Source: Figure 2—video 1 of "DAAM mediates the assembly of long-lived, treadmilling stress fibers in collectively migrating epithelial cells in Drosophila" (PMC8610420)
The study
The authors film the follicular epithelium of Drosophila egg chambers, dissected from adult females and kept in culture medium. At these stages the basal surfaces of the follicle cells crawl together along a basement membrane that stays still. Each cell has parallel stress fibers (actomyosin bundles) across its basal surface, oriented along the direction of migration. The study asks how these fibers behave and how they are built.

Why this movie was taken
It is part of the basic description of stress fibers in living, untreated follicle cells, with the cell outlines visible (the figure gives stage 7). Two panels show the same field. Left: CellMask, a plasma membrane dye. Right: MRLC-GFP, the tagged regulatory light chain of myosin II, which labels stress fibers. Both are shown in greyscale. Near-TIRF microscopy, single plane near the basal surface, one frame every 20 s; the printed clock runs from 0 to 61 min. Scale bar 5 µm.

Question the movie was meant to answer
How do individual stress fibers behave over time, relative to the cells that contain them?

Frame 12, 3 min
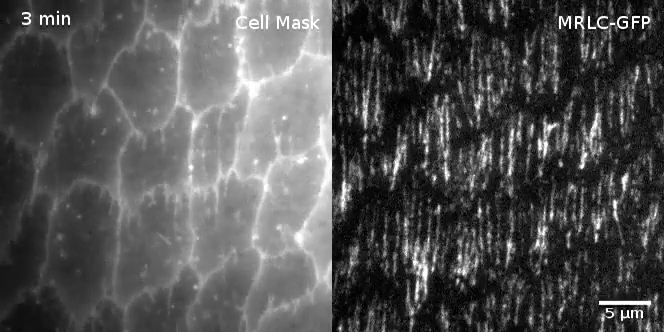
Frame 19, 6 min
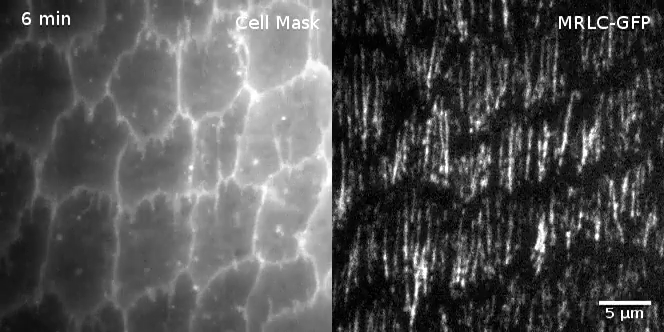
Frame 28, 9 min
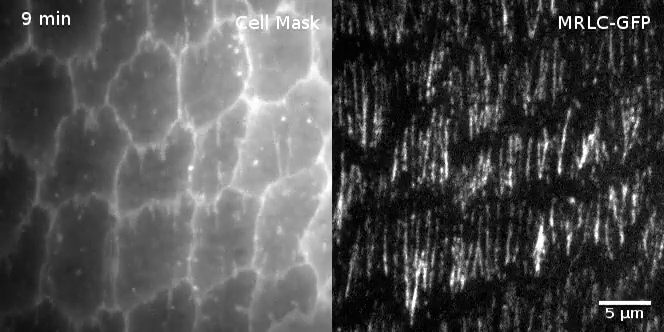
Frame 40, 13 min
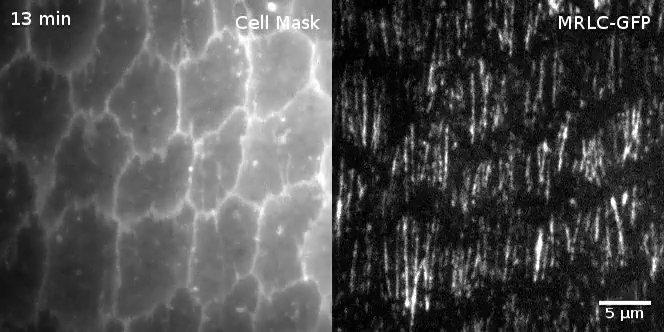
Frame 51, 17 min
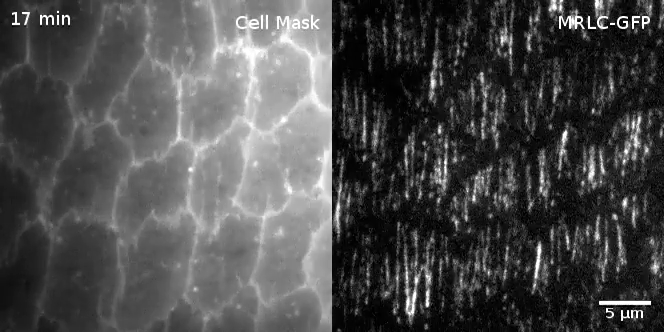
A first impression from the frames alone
Stationary myosin spots appear ahead of a fiber and the gap behind then fills. Seen: an isolated MRLC-GFP spot sits up to about 2 µm ahead of a fiber, stays still relative to the substrate, and within 1-3 min the dim gap behind it fills into a line. In one case (about 53-55 min) the fiber then grew past the spot. Inference: myosin may gather first at a young front adhesion, or an actin link may already exist and load myosin last. The spot would then predict where the fiber will grow. The order is not explained by simple elongation from the old tip.

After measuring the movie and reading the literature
Myosin spots ahead of fibers often get joined
In crawling fly egg-chamber cells, a still myosin spot sometimes appears up to about a micrometre ahead of a stress fiber and the gap then fills (within 3 min for 60 of 176 spots found), which fits the stepwise front growth the authors already describe.

Follicle cells crawl over a fixed basement membrane, so their stress fibers are extended at the front and removed at the back. The first reader noticed that extension sometimes seems to begin with a separate myosin spot, joined later.

What speaks against a strong version comes first. Only 60 of 176 front spots had a filled gap within 3 min, and 58 had none by 10 min. Across gaps of 1.3 µm or more 3 of 37 filled in 3 min, so 'up to 2 µm in 1-3 min' is exceptional. Rear spots, where no growth is expected, filled nearly as often (15 of 48). Detection was automatic and not hand-scored.

The event itself is real. In the 3-8 min example a spot appears, stays in place, the gap fills and the fiber then passes it. Of 176 spots, 155 could be tracked; they crept slightly rearward while the cells advanced. Spots were far commoner at fronts than rears (176 to 48).

Below 1.3 µm, 57 of 139 gaps behind spots filled in 3 min, against 55 of 751 at spot-free fronts. Against neighbouring fronts in the same frame the overall excess held (35% vs 14%, 127 events) and shrank by 10 min (71% vs 53%). Growth ran outward from the tip in 164 of 457 events, and the far part led the middle in 135; with no noise null, that second number is only an upper guide.

A second, independent movie shows the short-gap excess (21 of 47 under 1.3 µm) and 0 of 31 for longer gaps. There, 33 new myosin spots carried extra paxillin at onset, rising afterwards, but no clear paxillin excess before it. This supports young adhesions without showing which comes first. An actin link before myosin is untested: no opened movie has an actin channel. Fig 2 video 2 is a crop of the main movie, so it is no replicate.

The source paper already gives this account: an adhesion appears near the leading edge and an actomyosin segment coalesces behind to link it. Fig 2B shows spots joining, Fig 4C paxillin and myosin rising together, and the Discussion favours local myosin pulses. A cell-culture study reports myosin pulses building cortical fibers and reinforcing adhesions.

Left as new is a count, for two movies, of how often a spot is followed by a link. Because rear spots behave alike, it may only show that spot and fiber were parts of one beaded fiber. The mechanism is inferred.

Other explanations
1. Beaded fiber: spot and fiber are bright parts of one faint fiber and a short gap crosses threshold. About 40% as a major contributor, mainly under 0.9 µm (overlaps with the main explanation). For: 15/48 rear spots fill in 3 min vs 5/256 rear controls; the brightest spots did not fill more often (25%, n=59, vs 35%, n=470). Against: dark history was required; fronts outnumber rears.
2. Ordinary growth reaching any position ahead: explains most of the 10 min result (53% in local controls), not the 3 min excess.
3. Elongation from the old tip: the commonest clear order (164/457) but not the only one. Lack of a noise null means the 135/457 far-leading events may include chance.
4. Neighbouring cell's fiber rear taken for a spot: reduced by the membrane filter, may remain where the dye is dim; under 10%.
5. Drift, focus or display artefact: under 5%; same-frame controls differ.

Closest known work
PMC8610420 (source, opened): nearest; same event and explanation, with examples. Left as new: only the count of spots and their fill rate by gap length against spot-free fronts. PMC7877910 (opened at passages): in cultured cells myosin pulses build cortical stress fibers and reinforce nascent adhesions; same kind of process, but de novo fibers mostly under the nucleus rather than additions to a treadmilling front. PMC4714978 and PMC3396643 (abstract openings in search only, not opened): ventral fibers from arcs, and early myosin II contractile assembly; no front spot seen in what was shown.

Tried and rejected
First spot search without a dark-history rule rejected as main test: front 32% and rear 31% filled in 3 min, no directionality. First displacement measure gave NaN, replaced by peak tracking. Paxillin local maximum had a high baseline, replaced by small-window mean with lateral controls. Fig 2 video 2 rejected as replicate. Prediction across gaps of at least 1.3 µm rejected. Not run: hand-scoring of detections, noise null for onset order, local controls in the second movie, the CK-666 movie, spots after frame 151.

